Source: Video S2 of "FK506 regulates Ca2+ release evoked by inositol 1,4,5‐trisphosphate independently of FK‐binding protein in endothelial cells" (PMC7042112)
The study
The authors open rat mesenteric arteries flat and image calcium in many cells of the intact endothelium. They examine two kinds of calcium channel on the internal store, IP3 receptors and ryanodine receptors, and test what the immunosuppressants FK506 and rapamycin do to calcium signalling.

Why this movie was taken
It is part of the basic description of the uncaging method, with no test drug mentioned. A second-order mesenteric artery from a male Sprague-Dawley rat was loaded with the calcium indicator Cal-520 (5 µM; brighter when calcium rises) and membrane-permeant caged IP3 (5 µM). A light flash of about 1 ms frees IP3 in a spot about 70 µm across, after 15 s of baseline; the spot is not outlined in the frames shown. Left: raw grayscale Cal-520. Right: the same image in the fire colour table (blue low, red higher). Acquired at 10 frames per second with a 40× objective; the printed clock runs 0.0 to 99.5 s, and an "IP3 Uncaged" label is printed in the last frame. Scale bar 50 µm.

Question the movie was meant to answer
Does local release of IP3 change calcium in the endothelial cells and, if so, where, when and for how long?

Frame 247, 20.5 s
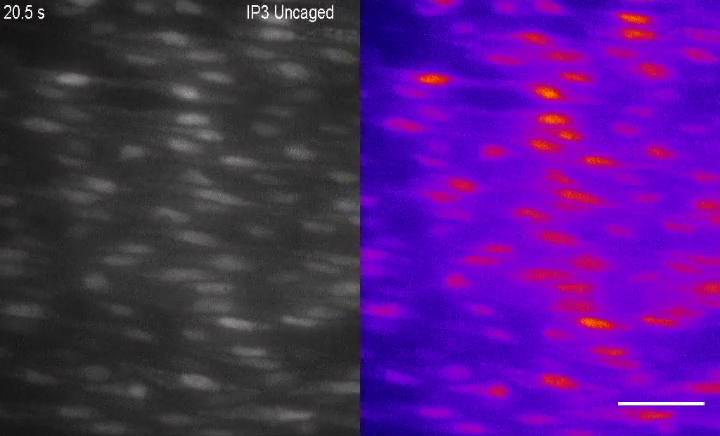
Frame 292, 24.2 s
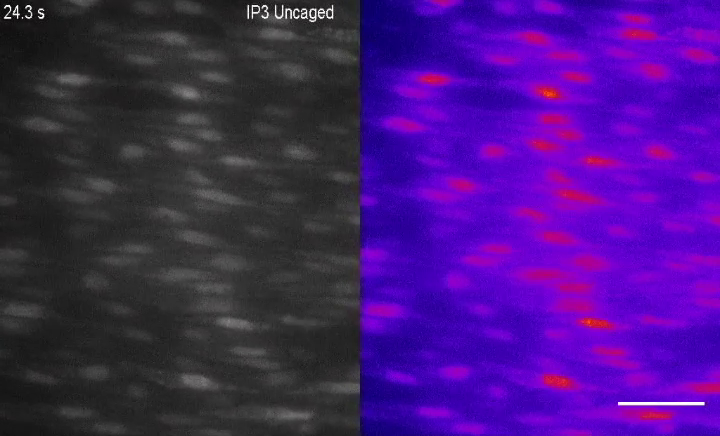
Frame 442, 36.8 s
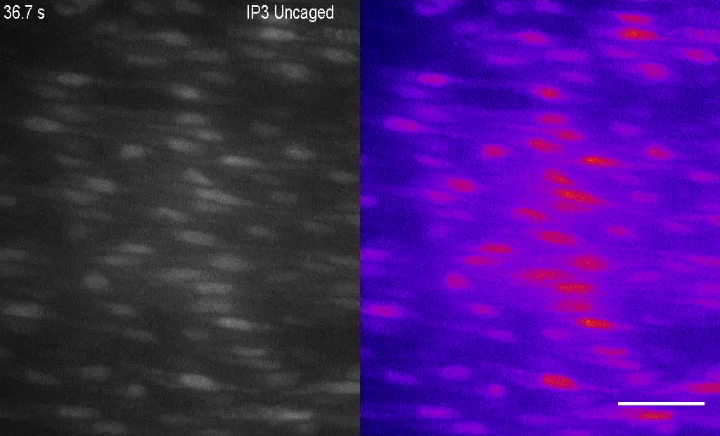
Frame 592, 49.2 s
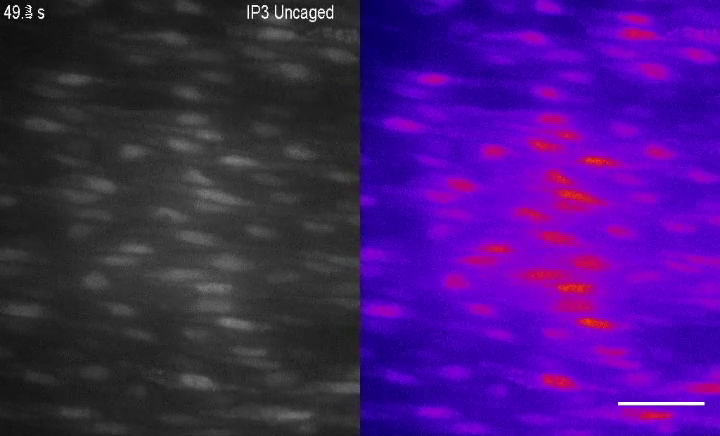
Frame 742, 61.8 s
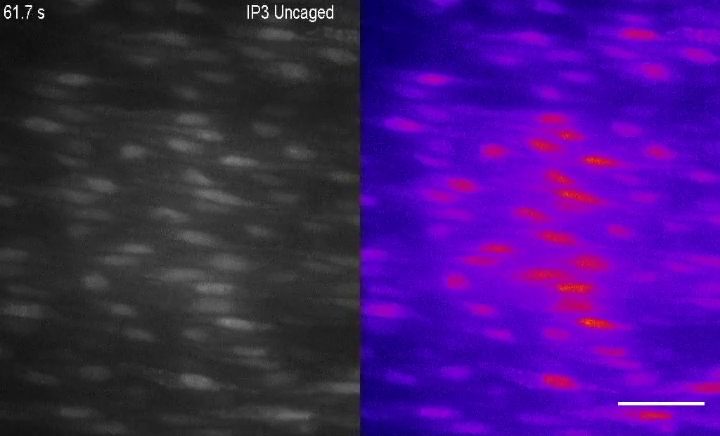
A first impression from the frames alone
The plateau has a sharp edge, and neighbours across it go in opposite directions. Seen: the cell just outside is among the brightest from about 16 to 28 s and was already raised at 15.0 s. By 45 to 54 s it has faded, while cells about 15 µm away inside the edge, and the thin cytoplasm around them, hold or gain signal. The edge looks like a straight line along the cells' long axis. Inference: whatever sustains calcium is kept by single cells and not shared freely through junctions over tens of seconds. This suggests a threshold or a cell-autonomous state such as store-operated entry, or a sharp light boundary.

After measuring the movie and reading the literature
Flashed cells keep calcium raised; most neighbours fade
In one recording, after a flash released IP3 in a patch of artery-lining cells, a slow second calcium rise appeared in all 28 cells inside the estimated flash circle but in only 13 of 61 outside it, including when first peaks were similar; a truly sharp edge was measured at one cell border only.

What could not be tested comes first. This is one recording; no other movie contains uncaging, and there is no image of the flash spot, no membrane stain, no blocker and no calcium-free run. Which cells were directly uncaged is inferred from the first frame after the flash.

The first reader's border is real. The cell just outside falls from 94 to 65 grey levels between 26-29 s and 50-54 s, while three cells just inside gain 5 to 9. In clean columns the step is about 2 µm wide. It follows a line already visible before the flash. But it is one border. Of nine close pairs across the estimated flash circle, three diverge, all stacked side by side, and none of five end-to-end pairs does. Over the whole patch the transition spans about 34 µm.

The wider pattern is firmer. After the first transient, calcium rises again in 28 of 28 nuclei inside the circle and in 13 of 61 outside. Judged only by the first frame, 28 of 30 early responders rise, against 13 of 59 others. Matching first peaks does not remove the difference: 28 of 28 inside and 11 of 30 outside. This speaks against a threshold on peak calcium. The best reading is that directly uncaged cells enter a late phase which most wave-recruited cells do not.

Three results pull the other way. The first-frame footprint bulges beyond the circle at the very border in question; with the bulge included, the edge no longer matches the circle, though the count stays at 32 of 33. The bright outside cell responded strongly in the first frame and still fell, so it may have had some IP3. And 13 of 41 late risers lie outside the circle, 8 of them within 15 µm. Those near the circle lie mostly to the sides, along the cells' long axis (9 of 14 against 1 of 11 above or below), which fits whole cells filling from a lit end, but outlines were not seen.

Cause is untested. Lingering IP3 or store emptying with calcium entry would fit. Nothing here measures gap-junction coupling.

The paper plots a long shoulder in directly uncaged cells (Figure 2a) and masks out the rest. The nearest paper opened, PMC12243451, already separates uncaged from wave-recruited cells; what remains new is their different late phase, in one artery. Comparing unmasked recordings with and without external calcium would decide.

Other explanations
1. Calcium threshold independent of the flash: about 10%. Against: matched peaks, 28 of 28 inside and 11 of 30 outside rising; A peaked at 4.6 times baseline and fell, D at 3.0 times and rose. For: plateau height does correlate with peak (AUC 0.89 for plateau above 0.5), and 11 of 30 well-activated outside cells also rise. A threshold on IP3 dose is not excluded and would be a form of the best explanation.
2. Optical or photochemical disc: about 7%. For: the zone matches the lit area approximately. Against: the named edge follows a line visible before the flash; the signal dips, rises again and falls; Figure 2b(iv) with 2-APB has only a small slow upward creep, well under 0.1 F/F0 by its bar, and no plateau of this size (read by eye); a sister paper states that flashes without caged IP3 gave no detectable response.
3. Out-of-focus smooth muscle below: about 8% as main cause, probable contributor to the broad haze. Against: local contrast rises in 26 of 28 inside. For: it also rises in 19 of 61 outside, and 2 of 28 inside do not survive subtraction.
4. Little gap-junction sharing: untested. Unequal neighbours at one border do not measure coupling, and the 5 end-to-end pairs did not diverge.
5. Drift: insufficient (no more than 0.1 px). Bleaching or recovery alone: insufficient, since 28 inside cells rise while 11 far cells fall from 0.155 to 0.087 dF/F.

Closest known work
Nearest: PMC12243451 (opened, passages; figures and videos not seen). Same method and laboratory. It separates cells in the photolysis site from wave-recruited cells and attributes the wave to regenerated IP3, with Gap27 and 18α-glycyrrhetinic acid not changing propagation. Left as new: the late phase (25-70 s) differs between the two classes, also at similar first peaks, in one recording.
PMC9328419 (opened): immediate rise in the spot, then waves recruiting cells not directly activated; spread scales with flash strength. No late comparison in the passages read.
PMC6341391 (opened, passages only): flash without caged IP3 has no detectable effect.
PMC6891240 (opened, passages only): photolysis in a chosen area; no edge comparison found.

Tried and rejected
Sharp edge all round with neighbours in opposite directions: rejected as general (3 of 9 close pairs; 34 µm transition). Exact match of edge to flash circle: reduced to approximate, because it depends on leaving out the top and on threshold. "Almost only" flashed cells: narrowed, since 13 of 41 risers lie outside the circle. Calcium threshold: disfavoured by peak matching. Drift: rejected. Edge-width fits dominated by single nuclei: not used. Fluctuation comparison: unusable, inflated baseline value. Seven literature searches gave no report of the late inside-versus-outside difference.

